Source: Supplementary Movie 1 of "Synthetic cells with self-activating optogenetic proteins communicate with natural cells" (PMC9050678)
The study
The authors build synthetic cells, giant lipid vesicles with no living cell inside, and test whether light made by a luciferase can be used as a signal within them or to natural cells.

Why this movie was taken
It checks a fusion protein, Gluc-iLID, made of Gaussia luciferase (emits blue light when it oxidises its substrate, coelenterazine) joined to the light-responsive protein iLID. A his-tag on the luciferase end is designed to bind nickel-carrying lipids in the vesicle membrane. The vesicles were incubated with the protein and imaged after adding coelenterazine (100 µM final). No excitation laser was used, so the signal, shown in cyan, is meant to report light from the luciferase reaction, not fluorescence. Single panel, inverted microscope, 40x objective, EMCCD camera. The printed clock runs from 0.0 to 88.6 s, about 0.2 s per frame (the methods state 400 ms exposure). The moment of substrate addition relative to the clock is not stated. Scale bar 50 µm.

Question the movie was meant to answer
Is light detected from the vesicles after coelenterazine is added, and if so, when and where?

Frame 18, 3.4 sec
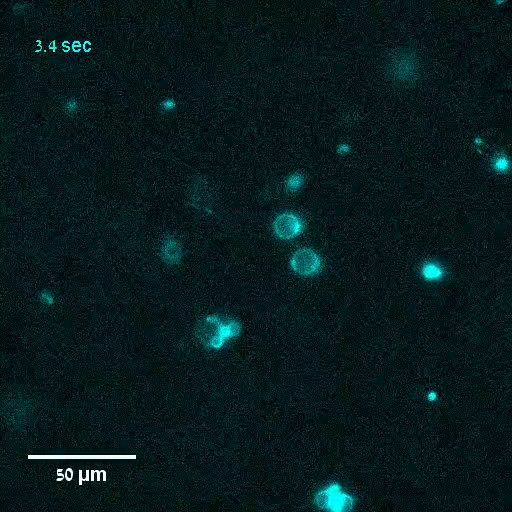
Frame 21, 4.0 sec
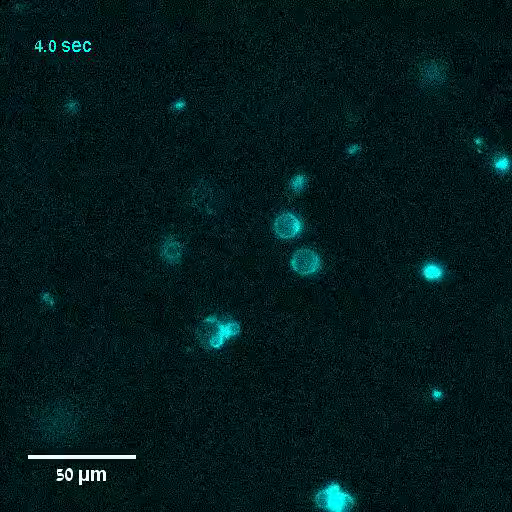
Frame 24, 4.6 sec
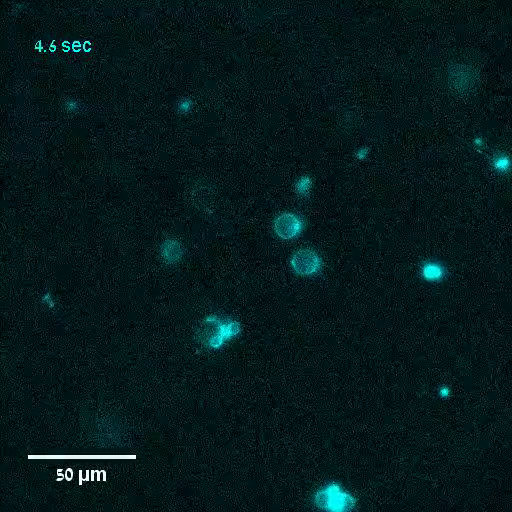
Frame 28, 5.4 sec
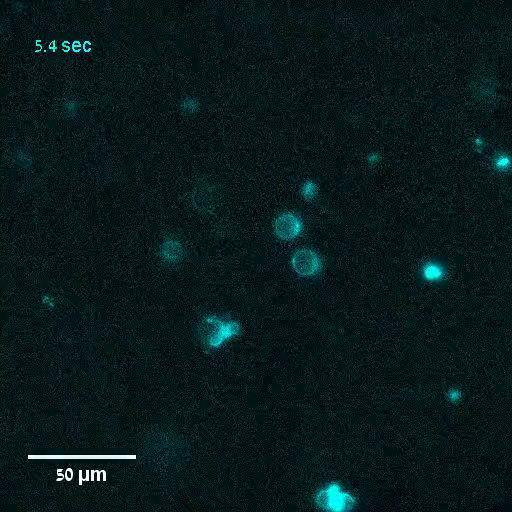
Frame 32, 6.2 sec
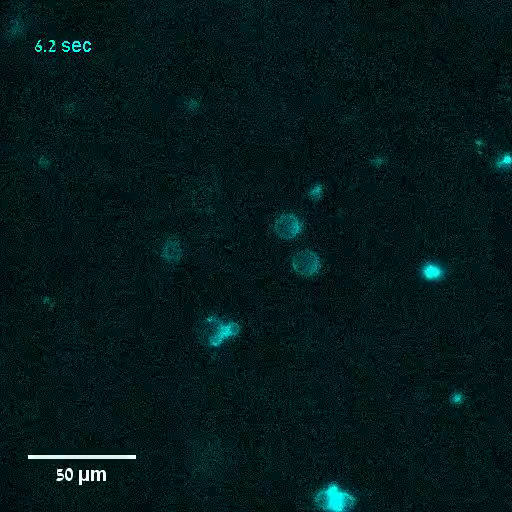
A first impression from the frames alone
Luciferase output on settled membranes falls within seconds, recovers about twofold over half a minute, then declines slowly. Frames: the pair peaks near 3 s, reaches a trough near 14 s at a little under one fifth of peak, climbs to about a third of peak near 47 s, then sinks to about two thirds of that second maximum. Neighbouring settled bodies also recover, without a change in the bright body's width and while the field between vesicles dims, so focus or gain is a poor explanation. Established: Gaussia luciferase usually gives a flash and then decays, and irreversible inactivation alone cannot give a rise. Inference: a concentrated substrate front passes and later evens out, unused enzyme binds, or a reversible inhibition is relieved. One speculative inhibition is specific to this fusion: light captured by the iLID flavin unfolds its helix and hampers the attached luciferase until dark reversion, which in iLID takes roughly tens of seconds, similar to the recovery. The movie does not favour this over simple mixing.

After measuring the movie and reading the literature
Glowing vesicles flash, dim, and partly recover
In one recording, all ten settled light-making bodies flashed after the fuel was added, lost two thirds or more of their light, brightened again by 1.3- to about 4-fold and then faded slowly; uneven stirring of the fuel is the likeliest cause, but no test of the cause was possible.

No experiment here isolates the cause. What can be established is the light curve. In this one movie, 10 of 10 settled bodies flash, dim and brighten again; nine of the ten clear the largest change found in 60 empty areas, and the faint ring does not. The central pair peaks at 3 s, drops to about a fifth by 15 s, returns to about a third near 48 s and then sinks to two thirds of that. Recovery ranges from 1.3- to about 4-fold. Three of three drifting bodies followed past the trough also brighten, one of them with the complete dip.

Imaging faults do not explain it. Summed light gives the same recovery in tight and wide apertures. The field between bodies dims smoothly, with its noise, while bodies brighten by unequal factors, and bodies differ even at matched pair brightness. Clipping affects only the first peak. Two cautions remain: the clock step is shorter than the stated exposure, so times may be stretched, and the field drops abruptly twice near the end.

For the cause, uneven delivery of substrate is my preferred inference, at about 55%. The chamber is seen to be stirred during dip and recovery, with drift falling from about 3.5 to 0.5 µm/s and three of four settled bodies nudged and returning. The diffuse glow shares almost none of the rebound, about 0.15 grey levels where a full share would be near 4.7, which argues for something local to the focal plane, if that glow is free enzyme. Against it, recovery is nearly simultaneous over the field with no front, and bodies that moved tens of micrometres rise too. The enzyme can be steeply cooperative, but the paper's own dose plot is flat at 50-100 µM and still about 40% at 10 µM, so dilution alone would have to exceed tenfold and inactivation probably helps the fall. Fresh enzyme binding, reversible inhibition and substrate held in lipid all remain open. Receptor feedback through iLID is possible but has no specific support; the paper's recruitment plots show that iLID responds, not that the luciferase suffers.

The paper uses the movie to show light at the membrane and prints one frame near the peak. Its bulk curve, without iLID and read every 30 s, decays smoothly. I found no report of this rebound in ten searches. It is best treated as an ordinary addition transient: early light from such vesicles should not be read as enzyme kinetics unless substrate is held constant. A perfused or premixed repeat with luciferase alone and a light-dead receptor would decide.

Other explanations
1. Exchange or late binding of unused Gluc-iLID as spent enzyme is replaced: about 13%. For: 100 nM protein incubated with vesicles, no wash in the passages read. Against: 1 h binding came first. Untested.
2. Product or substrate inhibition, or substrate released from lipid: about 15%. Source Fig. 2h is lower at 200 than at 100 µM, which allows mild substrate inhibition. The trend that fast-falling bodies recover more is not significant (rho -0.60, p=0.07, n=10; without the faint ring -0.53, p=0.14), so I withdraw it as support for lipid storage.
3. Reversible inhibition of luciferase by captured light through iLID: about 5%. For: the paper shows Gluc-iLID does activate on substrate, 2.5-fold recruitment, n=14. Against: field glow lacks the rebound, if it is the same free protein. That recruitment shows activation, not loss of luciferase activity. No Gluc-only or light-dead control.
4. Irreversible inactivation alone: cannot give the rise; may share in the fall.
5. Focus, gain, display or codec: about 4%. No excitation, so no photobleaching by a lamp.
6. Other or unseen processing: about 8%.

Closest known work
Nearest opened: PMC3387026, GLuc light is cooperative in coelenterazine (slope 2.9) and the authors suggest dilution quickly cuts the light. Same enzyme family and principle; tube assays, no rebound. What is left as new: only a described dip and rebound on vesicle-bound Gluc-iLID, one movie, cause open.
PMC9050678 (source, opened): bulk Gluc vesicles decay smoothly; no fusion, slow sampling.
PMC11591556 (opened in part): brighter GLuc mutants; cites Dijkema 2021, whose title attributes the flash to covalent inhibition after limited cycles (not opened); could explain fall, not rise.
PMC10049153 (opened in part): review of this system; passages read mention no rebound.
PMC11623596 (hit only): LOV2-regulated DHFR, a lead for light control of an attached enzyme. PMC10793642 (hit only): chemiluminescence activates iLID.
Ten searches showed no report of such a rebound; titles and openings only.

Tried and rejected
Defocus: aperture-independent ratio. Gain or exposure: field and noise decline smoothly while bodies rise unequally. Display curve: a check. Empty-area drift: a check. Ordered front during recovery: not found, which counts against a small-scale front. Left-right trend in recovery (rho -0.66) is confounded with brightness (rho -0.79), not claimed. Fall speed versus recovery: not significant, so the lipid-buffer idea is dropped as evidence. My first statement that the field shows no rebound at all is corrected: a very small body-like part is there. My first estimate that less than twofold dilution would suffice is withdrawn in view of Fig. 2h. Drifting bodies do not separate delivered from intrinsic causes, since every body behaves alike. Two-exponential fit of rise and decay was degenerate (both about 36 s) and is not used. Tracks of M3 and early top body were lost; M4 left the field at about 12 s.

